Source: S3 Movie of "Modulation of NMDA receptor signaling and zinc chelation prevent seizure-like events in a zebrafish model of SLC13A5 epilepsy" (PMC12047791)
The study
The authors disrupt slc13a5a and slc13a5b, the two zebrafish counterparts of a human citrate transporter gene linked to infantile epilepsy, and compare mutant and wild-type larvae in brain structure, behaviour, metabolism and neuronal activity.

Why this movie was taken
It is the wild-type forebrain recording, made for comparison with double mutants; midbrain and hindbrain were also filmed. The larva is 3 days post fertilization, untreated by test drugs, carrying Tg(elavl3:Hsa.H2B-GCaMP6s), a calcium sensor in neurons (green, brighter when calcium rises; the H2B tag directs it to nuclei). It was raised in PTU to prevent pigment, immobilized with α-bungarotoxin and tricaine, and embedded in agarose. One panel, a single confocal plane, 10X objective. Recordings were acquired at 9.6 frames per second for about 5 min; the caption says 1,000 fps, and how the file's 360 frames map to real time is unclear. No clock or scale bar is visible in the frames supplied; orientation is not stated.

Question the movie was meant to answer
How does the calcium signal of individual forebrain neurons behave over time in a wild-type larva, in how many cells does it change, how often and how strongly?

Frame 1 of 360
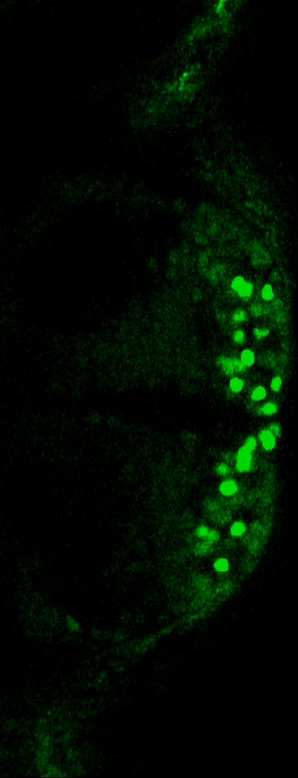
The forebrain of this 3-day-old wild-type larva is a young network whose neurons carry a calcium sensor on their chromatin. When a neuron fires, voltage-gated channels and glutamate receptors such as NMDA receptors admit calcium, which spreads into the nucleus and brightens H2B-GCaMP6s; the signal lags and outlasts the spikes, so it reports bursts better than single spikes. Slc13a5 normally imports citrate, a metabolic fuel and precursor that also binds zinc and so may influence NMDA receptors. This animal has the transporter intact and sets the baseline for the mutants. α-Bungarotoxin blocks neuromuscular transmission, whereas tricaine blocks sodium channels and may itself damp firing.

At the start, roughly twenty compact nuclei stand out in two groups flanking a dark midline, probably the two forebrain hemispheres near their rostral edge. Many neighbouring nuclei are far dimmer, and the dark interior probably contains neuropil, ventricle or tissue lacking sensor in this plane. The bright cells may hold high calcium, but strong sensor expression or unhealthy, calcium-loaded cells would look the same in one frame. The brightest nuclei look saturated, which could hide further rises. Only changes over time can show which neurons are active.

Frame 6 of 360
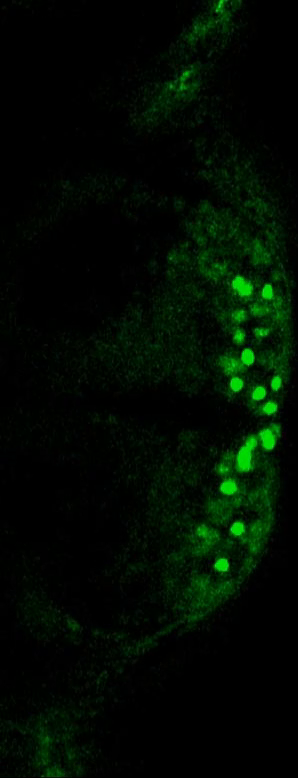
A subset of moderately bright neurons dims over these first frames, as if nuclear calcium were falling back after a rise that began before the recording. About ten nuclei in both hemispheres lose roughly 15–30% of their signal, including several between the brightest cells on one side of the midline and a small cluster on the other. As pumps and exchangers clear calcium, it leaves the sensor and its fluorescence falls. A shared response to the laser switching on is possible, but no onset was recorded.

The fall is selective: most other dim nuclei lose only about 2%, and the deeper diffuse tissue stays level. Uniform photobleaching or a focus shift would have taken them down too, so calcium clearance is the better reading, although bleaching confined to calcium-bound sensor is not excluded. The brightest nuclei look steady, but their saturation could hide a similar fall. No neuron clearly brightens yet.

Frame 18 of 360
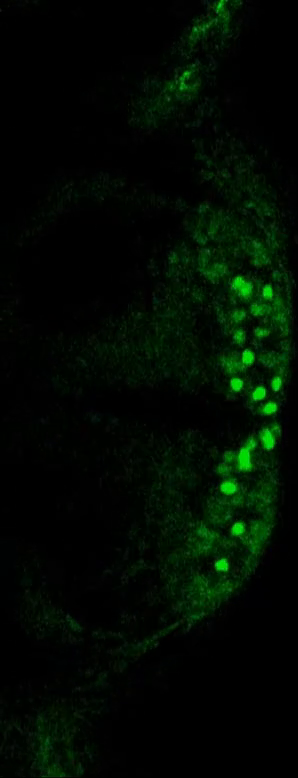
Two processes run side by side in this forebrain: one group of neurons keeps clearing calcium while two other neurons begin to take it up. The moderately bright nuclei that were already dimming fall much further, to roughly half to three-quarters of their starting signal, in both hemispheres, while most other dim nuclei have lost only about 5% since the start. The fall is exponential, with time constants mostly between about 5 and 15 frames, or 4–12 seconds if the file spans five minutes. That is slower than the 2.1-second decay used for evoked H2B-GCaMP6s responses elsewhere (PMC7694941) but plausible for a gradual end to strong firing. Its selectivity argues against focus drift or uniform bleaching.

Meanwhile a neuron between the outer pair and the midline cells of one hemisphere condenses out of its surroundings, gaining about a fifth, dipping, then starting to climb again. Across the midline, a dim neuron beside the brightest midline cells gains about a quarter. Their neighbours do not rise with them, so both probably fire independently, even as the shared signal subsides. The saturated patches of the brightest cells shrink, so those cells may be losing signal too.

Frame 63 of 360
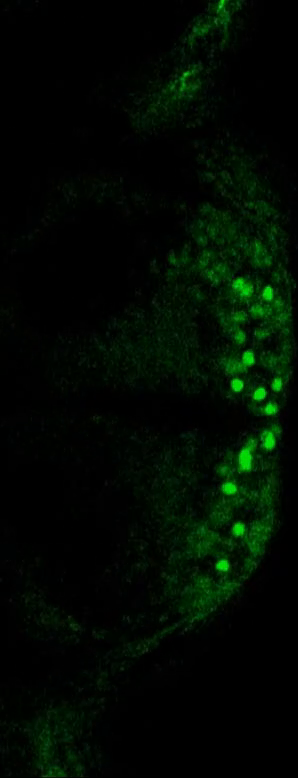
One forebrain neuron produces a strong calcium transient in this interval. Its nucleus, between the bright outer pair and the midline cells of one hemisphere, climbs steeply over about eight frames, wavers slightly, rises further to a plateau and then loses about 40% of its peak by the current frame. H2B-GCaMP6s barely dips between the two steps, so renewed firing probably added calcium before the nucleus had cleared. If the file spans five minutes, the elevation lasted about half a minute, which favours sustained or repeated firing over one slow decay. The plateau nears saturation, so the true size is hidden.

A second neuron, beside the brightest midline cells of the other hemisphere, peaks early in the interval and then fades to well below its earlier level. The two nuclei peak at different times and their neighbours do not follow them, so focus drift or a laser change is an unlikely cause and the activity looks local rather than a synchronous wave. Late in the interval a neuron nearer the midline also brightens modestly. Calcium signalling therefore persists despite tricaine, though sparsely. The brightest neurons stay nearly constant, so high brightness is still a poor guide to firing.

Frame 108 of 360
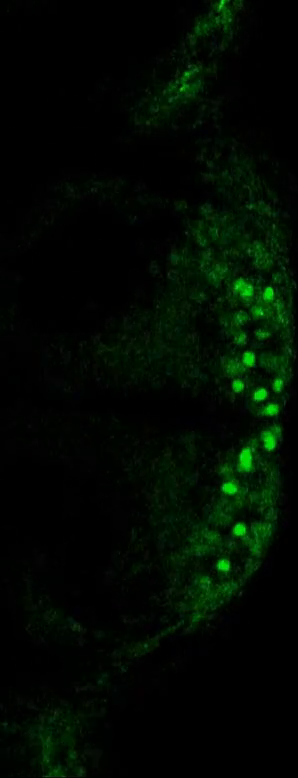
The neuron that had just fired finishes clearing its calcium, rests, and then begins to take it up again. Its nucleus, between the outer pair and the midline cells, falls to a low around the middle of this interval, then nearly doubles in signal by the current frame. The flattened dim nucleus nearest to it gains only slightly and the bright cells around it show no matching rise. Tissue drift through this period is slow and steady, so a new burst in this cell explains the change better than movement through the focal plane.

In the other hemisphere, a dim neuron far from the midline gains about a third more slowly and then slips back, a weaker candidate for firing. Elsewhere the strongly fluorescent nuclei mostly hold or fade slowly. The slim nucleus joined to the brightest midline cell continues to shrink and lose signal, consistent with a slow fall in calcium, bleaching or drift out of the plane. Two bright nuclei in the first hemisphere dip briefly, the one nearer the midline only late, which could be small calcium changes or slight focus shifts. Activity remains sparse, perhaps partly because of tricaine.

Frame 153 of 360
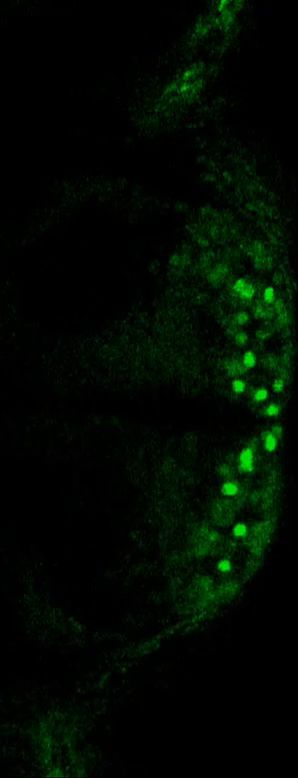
The same neuron that fired early in the recording fires again here. Its nucleus, between the outer pair and the midline cells of one hemisphere, climbs to more than twice its resting signal about ten frames into the interval, drops partway, rises to a second, smaller peak and then falls back toward its surroundings by the current frame. The separated peaks suggest at least two bursts, with calcium entering again before the nucleus had cleared. The whole event lasts roughly 40 frames, about half a minute if the file spans five minutes.

The flattened nucleus beside it fades instead, and the bright cells around it do not follow its peaks, so movement through the focal plane is an unlikely cause. Recurrence in one cell points to intermittent spontaneous firing, through either intrinsic excitability or a private input. In the other hemisphere, a faint neuron farther from the midline brightens briefly around the middle of the interval, a smaller possible transient. A neuron at the rostral edge near the midline dims more gradually and its nucleus turns patchy, through bleaching, drift or falling calcium. Most of the brightest nuclei hold nearly constant, so activity remains confined to a few cells.

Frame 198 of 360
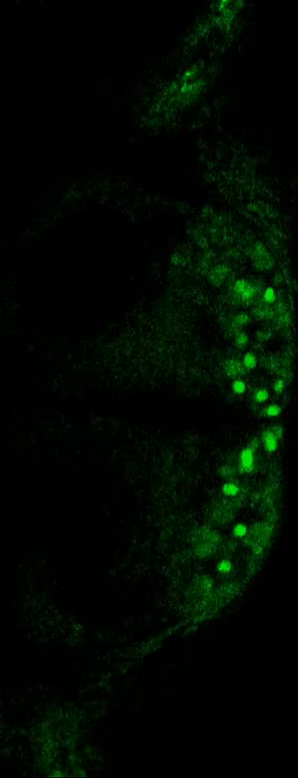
The network settles into low-level activity: several neurons in one hemisphere show small, separate rises in nuclear calcium, but none fires strongly. The neuron that produced the earlier transients brightens by about a third early in the interval and falls back within some 15 frames. A dim neuron nearer the midline peaks slightly later, gaining roughly a tenth to a fifth, and the diffuse nucleus still nearer the midline gains about a quarter after that. These rises exceed the flicker of inactive nuclei but come one after another, so they fit weak firing in individual cells better than a shared focus shift. None is large enough to be certain.

The main slow trend is loss. The larger neuron of the outer pair turns patchier and dimmer, and a bright nucleus between that pair and the midline also weakens, while the pair's other member holds nearly steady. Bleaching, slight defocus or slow calcium clearance could produce this, with saturation making the loss uneven between cells. Activity in this plane is sparse and weak at this stage, and tricaine may contribute: in 4-day larvae it cut the count of bright pallial nuclei to about 41% of baseline (PMC11458748).

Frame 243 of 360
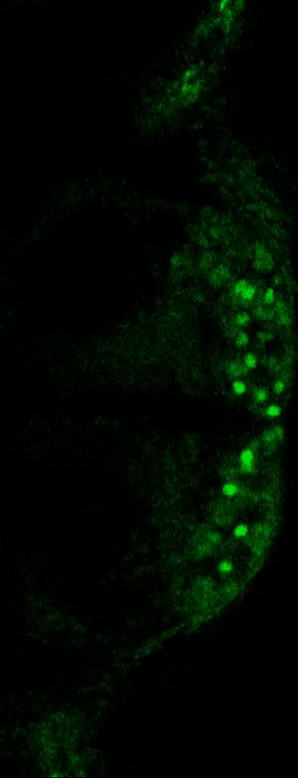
One strongly bright neuron loses its calcium signal in this stretch. The neuron at the rostral edge beside the midline holds its nuclear signal at first, then falls by about two-thirds within some 25 frames. Its decay, with a time constant near 10 frames, resembles that of the group that dimmed at the start. The nucleus keeps its position and width through most of the fall, and the dim neuron touching it stays level, so uniform bleaching, a laser change or local movement fits poorly. Pumps clearing calcium after a long elevation is the better reading, although no rise was seen and a single plane cannot fully exclude drift in depth.

In the other hemisphere, the neuron that fired earlier gains about half again near the start and fades within a few frames, a smaller repeat. The diffuse nucleus near the midline also rises and then falls. The outer-pair member nearer the rostral edge dims late, as does a bright neuron near the midline. These two late dips overlap, so a slight shared movement is possible, though most other bright nuclei nearby stay level.

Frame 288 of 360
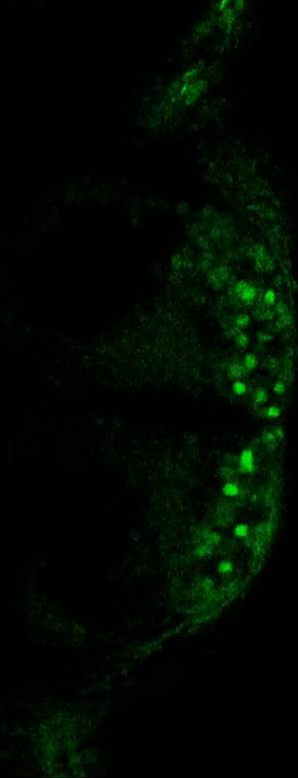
One neuron of the outer pair, the one nearer the rostral edge, regains nuclear signal within the first ten frames and stays elevated with small fluctuations. Bleached sensor would not recover like this, so bleaching does not explain its earlier fade. A bright neuron near the midline in the same hemisphere recovers over the same frames, so a small shared movement of the tissue, or shared input, is as plausible as independent firing. The larger member of the outer pair does not recover in step with them, which argues against a laser change.

The midline neuron then loses about a third of its signal by the current frame while the outer one stays up. Its nucleus keeps its width as it dims, so falling calcium is a good explanation for this second phase. In the other hemisphere, a dim neuron in the cluster far from the midline slowly gains about 40% and holds it, a possible sustained calcium rise, while the bright neuron farthest from the midline drops abruptly and partly recovers. The lost neuron at the rostral edge remains faint. Activity is still confined to individual cells, without coordinated bursting in this plane.

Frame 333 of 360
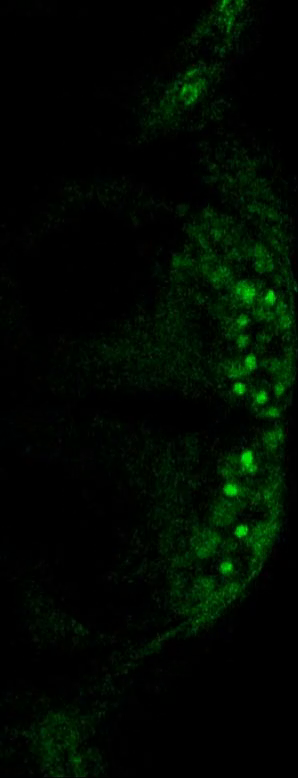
One neuron near the midline, probably the one that recovered and faded in the last stretch, gains nuclear signal again. It begins dim, brightens by about 40% over the first half of the interval, holds, and dips slightly at the current frame. Its nucleus keeps nearly the same width and position throughout. Repeated rises in one cell fit intermittent firing, with calcium entering again before the nucleus has fully cleared. Its bright neighbours stay level or dim, so a laser change or synchronous burst is unlikely.

The bright neuron at the rostral edge beside the midline, which held steady while its partner across the midline faded, now loses over 40% of its signal. Its nucleus hardly changes width, and the neurons next to it do not share its time course. The two edge cells also faded about a hundred frames apart. Separate falls in calcium therefore fit at least as well as local movement out of the plane, although slow drift of the tissue keeps movement possible. The outer pair stays nearly constant, and no coordinated activity appears.

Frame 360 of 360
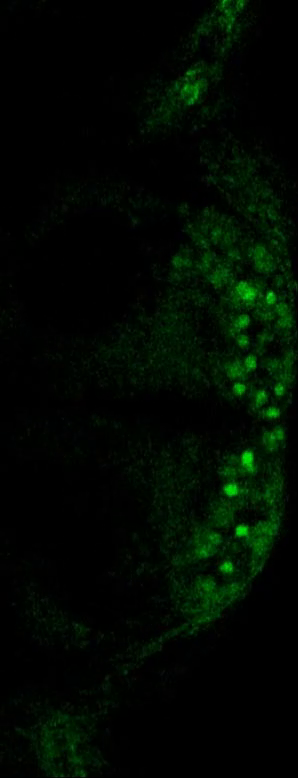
Near the midline, one neuron brightens once more and then loses nuclear signal. It is probably the cell that had just brightened: it dips slightly, peaks about ten frames into the interval, then falls by some 40% to a diffuse nucleus. Calcium entry and clearance would explain this rise and fall, making it the strongest candidate for activity in this late stretch. A second neuron slightly farther from the midline dims earlier and stays lower, so the two do not fall together. The edge neuron beside the midline regains about 40% and then slips back a little; its loss was therefore reversible, through a calcium change or small movement through the plane.

The outer-pair member nearer the rostral edge also dims by about a fifth, while the brightest midline cell across the midline holds nearly constant.

Overall, this wild-type plane shows one neuron firing repeatedly, a second with a brief early transient, a shared early decline in about ten cells and several smaller or ambiguous single-cell changes, without synchronous bursting. Saturation, tissue movement and tricaine limit any firing rate drawn from it, and comparison with mutants needs their recordings.

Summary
Voltage-gated channels and glutamate receptors admit calcium into active neurons. Some reaches the nucleus and brightens H2B-GCaMP6s; pumps and exchangers then clear it. The signal is therefore a slow, indirect readout of firing.

In this wild-type forebrain, about twenty nuclei, probably in both hemispheres, are bright at frame 1 against many dim neighbours. About ten moderately bright ones lose a quarter to half of their signal by frame 18, while most other dim nuclei lose about 5%. One neuron rises from about frame 8, plateaus at frames 26–52 and has dropped about 40% by 63; the same cell fires again at frames 99–153, with two peaks, and shows a smaller rise near frame 212. A second neuron, across the midline, peaks near frame 23 and is back down by 40. Smaller rises occur in other cells between. An edge neuron beside the midline loses two-thirds of its signal at about frames 208–232. A neuron near the midline dims and recovers twice after frame 230, then falls again by 360. No synchronous burst appears. If the file spans five minutes, each frame is roughly 0.8 seconds, but that mapping is unconfirmed.

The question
The movie answers this partly. Most bright neurons hold steady or fade slowly. Two neurons show convincing transients: one fires at least twice, once to more than double its resting signal, and the other once, gaining about half. A handful more show rises of about 20–50%, and one bright midline neuron fluctuates repeatedly. Applying a cut-off of a 30% rise gives 16 rises in 10 of 77 nuclei, some of which slow tissue drift could mimic. Activity is thus sparse and mostly single-cell, apart from the shared decline at the start. Early saturation of the brightest nuclei hides their changes, uncertain timing prevents a true rate, and tricaine may suppress firing: at 4 days it lowered the count of bright pallial nuclei to about 41% of baseline (PMC11458748). One plane in one larva cannot establish the wild-type norm. With the same cut-off, the single double-mutant forebrain movie gives 34 rises in 15 of 120 nuclei, with more of them at least doubling, but it differs in brightness and drift, so this is only suggestive.

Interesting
1. A small set of neurons stays much brighter than its neighbours for most or all of the movie. They could have sustained high calcium, strong sensor expression or calcium-loaded, damaged nuclei. One lost two-thirds of its signal over some 25 frames while the nucleus touching it stayed level, so at least that one probably held high calcium. A calcium-insensitive nuclear red reporter for normalization, plus a cell-death stain, would separate these.

2. Moderately bright neurons on both sides of the midline dim together in the first 18 frames while most other dim nuclei barely change. This looks like calcium clearance after a shared elevation; uniform bleaching or focus drift fits poorly. A few cells fall early in the wild-type midbrain and mutant forebrain movies too, which fits a response to laser onset, but no onset is recorded, so I have moderate confidence at best. Repeated laser-on epochs separated by darkness, compared with two-photon imaging and eyeless larvae, would test it.

3. One neuron fires in at least two long episodes, each with more than one step or peak, without its neighbours, suggesting intrinsic excitability or private synaptic input. I am confident of the rises, less so of their cause. Volumetric imaging without tricaine, with glutamate receptor blockers, would distinguish synaptic drive from intrinsic firing and exclude drift.

